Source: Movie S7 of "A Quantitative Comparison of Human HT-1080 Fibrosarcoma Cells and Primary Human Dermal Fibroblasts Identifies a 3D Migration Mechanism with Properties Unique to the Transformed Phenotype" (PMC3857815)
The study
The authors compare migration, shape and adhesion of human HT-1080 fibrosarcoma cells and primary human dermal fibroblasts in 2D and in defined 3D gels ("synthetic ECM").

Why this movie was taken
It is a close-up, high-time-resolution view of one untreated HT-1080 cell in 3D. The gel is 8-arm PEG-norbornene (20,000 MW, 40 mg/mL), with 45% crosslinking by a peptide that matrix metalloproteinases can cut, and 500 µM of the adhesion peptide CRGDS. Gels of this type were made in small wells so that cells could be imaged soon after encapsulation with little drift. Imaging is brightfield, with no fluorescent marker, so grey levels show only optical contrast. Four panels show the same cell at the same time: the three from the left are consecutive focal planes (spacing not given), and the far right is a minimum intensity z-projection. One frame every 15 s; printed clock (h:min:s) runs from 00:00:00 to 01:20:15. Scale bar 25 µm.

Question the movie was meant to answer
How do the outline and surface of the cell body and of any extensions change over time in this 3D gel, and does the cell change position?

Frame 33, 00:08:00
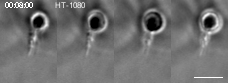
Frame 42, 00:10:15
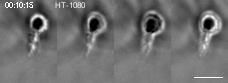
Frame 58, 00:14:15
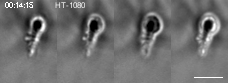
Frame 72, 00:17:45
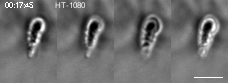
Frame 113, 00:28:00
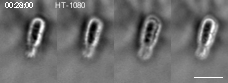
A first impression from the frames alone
Minute-scale pulsing at one flank site, alternating with surges of the tip. Seen: a projection about 4 µm long stands on one flank in frame 58 and is absent in frames 56 and 65. My earlier notes timed seven appearances at the same site (14:15, 15:30, 16:30, 18:00, 18:45, 19:45, 21:00), spaced 45 to 90 s, then it stopped. The first tip surges followed a flank projection. Inference: a confined cell may be shunting pressurised cytoplasm between two weak outlets, or a cortical oscillator may drive both. Established: blebs form and retract over tens of seconds to a couple of minutes in many cells. Fixed-site recurrence with alternation to a second site is less ordinary.

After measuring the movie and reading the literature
A bleb keeps firing at one gel-fixed spot
In one cancer cell in a gel, a small bubble-like bulge popped out seven times in seven minutes at one place on its side, four of those times followed within 30 seconds by a swelling nearer the tip, and it fired at that place again 12 to 15 minutes later although the cell body had shifted.

This is one cell, with no membrane, actin or pressure signal and no perturbation, so the cause is untested.

A fibrosarcoma cell elongating in a degradable gel blebs repeatedly from one place on its flank. Kymographs confirm all seven appearances the first reader timed (frames 58, 63, 67, 73, 76, 80, 85) in two focal planes, 6-13 times the quiet-period noise. Each bulge reaches about 3-4 µm within one 15 s frame and is gone one or two frames later, as blebs do. The mean interval is 67 s; the regularity is what a process with a short recovery time can give, so no oscillator is shown.

Alternation holds for four of seven pulses. A whole-cell scan found a distal-left site firing one or two frames after flank pulses 58, 63, 67 and 73, but also once before them all, and not after the last three. On average the distal process is low when the flank bulges and high 30 s later (shuffle P 0.001-0.006). I chose that site after seeing the data, among about 48 tests, and one box loses significance when event 73 is dropped. Tip length has no fixed lag and total distal brightness is weak. I call the alternation suggestive.

The first reader missed that the site was not finished. It fired again at 135, 144 and 146, 12 to 15 minutes later. All ten firings lie within about 1.4 µm, with background drift under 0.6 px, while the dark body centroid moved about 9 µm. Part of that is shape change; by eye the rear edge moved 4-5 µm, and neighbouring knobs also stayed put. So the outlet is fixed to the gel, or to membrane that itself does not move; these cannot be told apart.

My reading is common contractility-driven blebbing at a gel-fixed weak place, with brief local sharing of pressure or cytoplasm (50%). Two refractory sites in step by chance is the main rival (27%). A bleb of about 22 µm3 is too small to drain a whole cell.

The paper arrows these same blebs, at frame 63 in Figure S5A and at 135 and 144 in S5B, invokes hydrostatic forces, and says folds stay fixed relative to the matrix. What I read gives no count, timing, alternation or refiring. A review says one bleb can reduce others in some cells, and a model has pressure restored at each retraction. Neither of the two testable movies shows a site this active, though by a margin of one pulse. It is a measured new case of a known kind. Fast imaging of membrane, actin and gel beads would test it.

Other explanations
1. Two independent sites with similar refractory times, in step by chance: 27%. For: tip CCF null, alternation in only 4 of 7, distal pulse at 55 without a flank pulse, corrected P about 0.05. Against: four successive ordered pairs; uncorrected P 0.001-0.006.
2. A cell-wide contraction clock driving both: 10%. For: dark waist flashes at 62, 71, 75, 83 precede 4 of 7 flank pulses by 1-2 frames. Against: averaged over all seven the waist dip is not significant (P 0.18 and 0.15); intervals fit a refractory process.
3. Actin-driven spike rather than bleb: 8-10%. For: small and narrow, no label. Against: full size in <=15 s, rounded, gone in 15-30 s.
4. Focus, drift or display artefact: <2%. Planes agree, drift small, control quiet.
Not separable: gap in the gel, fold anchored to the gel, or a patch of membrane that simply does not move while cell contents flow past.

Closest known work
Nearest opened: PMC3857815 itself (passages): same cell, same blebs arrowed, folds fixed to the matrix. Left as new: count, timing, one site over 22 min, brief alternation.
PMC3989058 (opened, passages): review; pressure release by a bleb lowers bleb growth elsewhere in some cells, while in M2 melanoma cells sites are independent. Same idea; not repeated firing at a gel-fixed site.
PMC4632591 (opened, passages): model in which bleb growth lowers pressure and retraction restores it, so blebbing is cyclical. No fixed site or second outlet in the passages read.
PMC5532237 (opened, passages): cell geometry picks bleb sites in Dictyostelium; no repeated firing in the passages read.
PMC10778383 (opened by word search, no match): HT1080 blebbing and vimentin.
Not opened, abstract only: PMC6391022 (cytoplasm flows into blebs at constant cell volume); PMC8982894 (periodic cortical waves); PMC13213987 (invaginations at bleb bases).
Older papers on bleb cycles and cortical oscillation are outside what I could open, so absence from print is not claimed.

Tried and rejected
Fixed lag between flank and tip length: CCF null. Clock: not distinguished from a refractory process. Waist contraction as trigger: 4 of 7, average not significant. Total distal brightness in antiphase: P 0.19 plane 1, 0.03 plane 2. CCF of the small plane-1 distal box at +2: inside null. First outside-edge detector was invalid (text and dilation) and replaced. The a check detector's S5 hits of 5 that I inspected lay on the tip and internal texture. A check showed file numbers, not kept indices, and was not used. The S5 neck spur is lasting, not pulsing, by eye.

